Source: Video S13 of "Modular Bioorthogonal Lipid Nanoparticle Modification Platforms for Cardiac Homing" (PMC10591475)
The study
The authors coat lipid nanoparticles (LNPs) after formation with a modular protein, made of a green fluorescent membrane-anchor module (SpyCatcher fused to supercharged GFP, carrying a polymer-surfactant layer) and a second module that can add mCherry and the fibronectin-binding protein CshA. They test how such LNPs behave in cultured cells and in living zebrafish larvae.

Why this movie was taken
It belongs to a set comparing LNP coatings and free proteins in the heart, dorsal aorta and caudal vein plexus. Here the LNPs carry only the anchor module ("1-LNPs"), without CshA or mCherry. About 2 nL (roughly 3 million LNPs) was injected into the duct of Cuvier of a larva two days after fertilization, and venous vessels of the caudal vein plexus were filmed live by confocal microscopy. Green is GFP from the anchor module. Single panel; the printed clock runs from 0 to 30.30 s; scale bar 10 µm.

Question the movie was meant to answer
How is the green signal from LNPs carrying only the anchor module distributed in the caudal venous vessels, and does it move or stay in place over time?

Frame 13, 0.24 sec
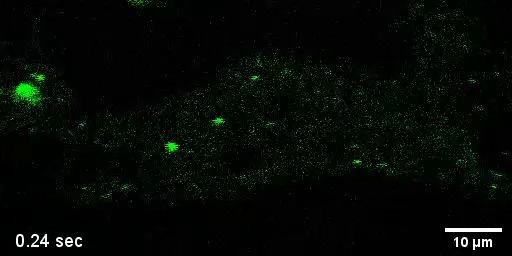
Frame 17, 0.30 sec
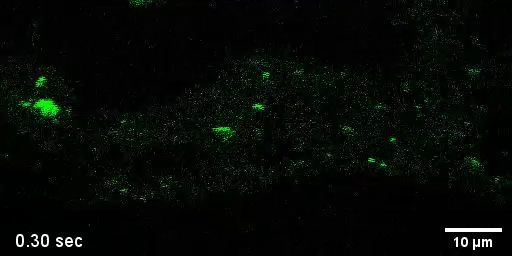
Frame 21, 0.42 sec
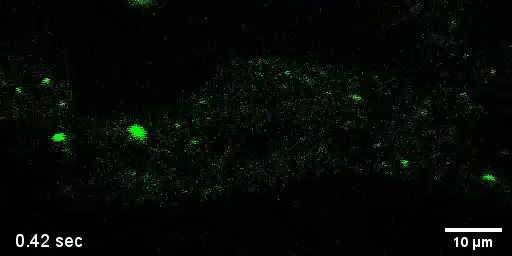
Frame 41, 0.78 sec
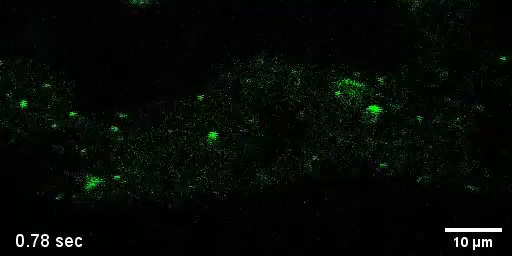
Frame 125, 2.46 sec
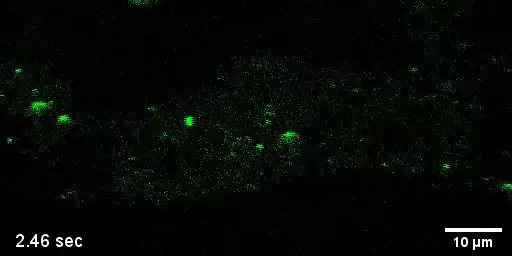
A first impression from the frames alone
Anchor-only LNPs circulate partly as dense bodies 2-4 µm across. Seen: many intense bodies of 2-4 µm pass through, for example at 0.24, 5.04-5.16, 15.42-15.78, 16.44, 17.34 and 28.56 s. Established: LNPs are typically around a tenth of a micrometre, so these cannot be single particles, although blur enlarges small objects. Inference: LNPs cluster in the injected sample or in plasma, perhaps bridged by serum proteins or by the charged GFP-surfactant coat, or they load onto cells. Clustering would change clearance and complicate any comparison between coatings.

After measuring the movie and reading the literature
Coated lipid nanoparticles circulate partly as micrometre clumps
In one living zebrafish larva, about 21 bright green bodies 2-3 micrometres wide passed in the blood among many smaller dots over 30 seconds; they are probably clumps of the coated lipid nanoparticles, which the source paper shows sticking together outside the fish, although what the bodies contain was not tested.

No test here shows what the bodies are made of. The injected sample was not imaged under fluorescence, cells are not marked in this movie, and single-particle brightness is not calibrated. What can be shown is size, movement and number.

In the movie, 71 of 4,846 green detections are at least 2 µm wide, in 55 of 507 sampled frames. They come from about 21 passing bodies, of which 8 reach 2.5 µm and 5 reach 3 µm. The best are followed over 5-6 sampled frames at about 145-160 µm/s. Blur, scan skew and clipping are too small to make them. They are a minority: the median object is 0.95 µm, large bodies hold about 1% of displayed green, and the example near 5.1 s is only 1.5-1.8 µm. The observation stands, with size and frequency trimmed.

The best explanation is that coated particles were already clumped before injection. The supplement shows micrometre clusters of anchor-only particles by cryo-EM, states that the particles clump, especially when coated, and lists 750 nm or 265 nm for concentrated coated particles against about 122 nm uncoated. The main text says concentration did not change size, which fits only the uncoated ones. Against this, the main light-scattering curves show no dominant micrometre peak, and cryo-EM preparation can gather particles.

Large moving green bodies recur in 2 of 5 other movies: the aorta with the same coating and the plexus with 1:3-LNPs. None moved in the 1:2-LNP plexus movie, though it has red bodies, and no green object appears with free proteins. Frequency does not follow light-scattering size: 1:3-LNPs scatter as small particles but show the most large bodies. I therefore make no claim about ranking coatings.

The 1:3 movie also complicates the reading. Several of its bodies are 7-8 µm across by eye and could be loaded cells, and once a coiled green fibre passes, which is not a cell. Bodies there are not found beside dark cell holes more often than by chance (8% of 36 against 11%), but colour bleed-through means a cell core cannot be excluded.

Clumping by serum proteins after injection is also open. Large circulating liposome aggregates were already seen in zebrafish after switching liposomes to positive charge (PMC7371701). The source mentions granular fluorescence and attributes it to fibronectin, without sizing the grains. This is a new case of known behaviour. Imaging the injectate on glass and in plasma would settle it.

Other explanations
1. Clumping or growth in plasma by serum-protein bridging, about 0.15. For: PMC7371701; the authors invoke SpyCatcher sticking to plasma fibronectin. Against: clumps exist in buffer; puncta do not rise over 30 s (10.1 to 8.3 per frame). Time since injection is not given, so this is a weak test.

2. Cells or cell fragments loaded with LNPs, about 0.12 for most bodies, higher for a few. For: a pale, partly hollow 5-6 µm body (by eye) at 15.4-15.8 s in S13; S10 has about seven compact bodies of roughly 4.5-5.7 µm half-maximum width, about 7-8 µm overall by eye, which look cell-sized; some S10 bodies lie beside a dark hole (e.g. frame 907). Against: visible holes in S10 read 0.31 of local red (positive control), while green bodies read 1.4-2.4; a hole next to a body is no commoner than by chance (2-3 µm: 8% of 36 against 11%; >3 µm: 13% of 15 against 18%). Bleed-through of green into red can fill a hole, so the core test does not exclude cells. The same test in S13 (0 of 136 against 10%) is not usable, since the body's own halo raises the surround to 1.32.

3. Autofluorescent cells, about 0.02: no green objects in S16/S19, but green gain there is unknown.

4. Single LNPs enlarged by blur, motion or clipping, about 0.01 for bodies >=2 µm; blur does set the size of the 0.95 µm puncta.

5. Giant fused vesicles or lipid/protein ribbons: not excluded; counted within the leading reading.

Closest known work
Nearest opened: PMC7371701 (aggregation passages read). Same: bright liposome aggregates flowing in embryonic zebrafish blood, live (Fig. 5d, e). Differs: liposomes switched to cationic by light inside the fish, no protein coat, clumps form after injection through serum proteins; stated tendency to aggregate at +5 to +20 mV. The source lists +3.7 mV for 4-LNPs, a related coat. PMC10591475 (source, opened): same particles, clumping by cryo-EM and DLS, grains in Fig. 6; does not size grains or link them to clumping. PMC9665412 (not opened, abstract opening only): fibrillar aggregates localise in the caudal vein; different material. Left as new: only the measured 2-3 µm size and count of circulating bodies for this coating, in one fish per vessel movie.

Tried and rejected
Bursty arrival (Fano 10.1 for large, 3.2 for small): inflated by seeing one body in many frames; dropped. S13 hole test: body halo spoils it; dropped. S10 red-core test: has a positive control but bleed-through prevents a conclusion. LNP count: 3 million in an assumed 60-90 nL predicts 115-344 per 2-4 µm slice against 9.6 puncta per frame; assumed volume and unknown detection limit, suggestive only. Autofluorescence control: gain caveat. Earlier idea that 1:2 coating suppresses clumps: withdrawn, since red bodies occur in S7 and 1:3-LNPs show the most large bodies despite small DLS size. The 725 red objects in S16 were not interpreted. No remaining movie could be opened (limit 5).

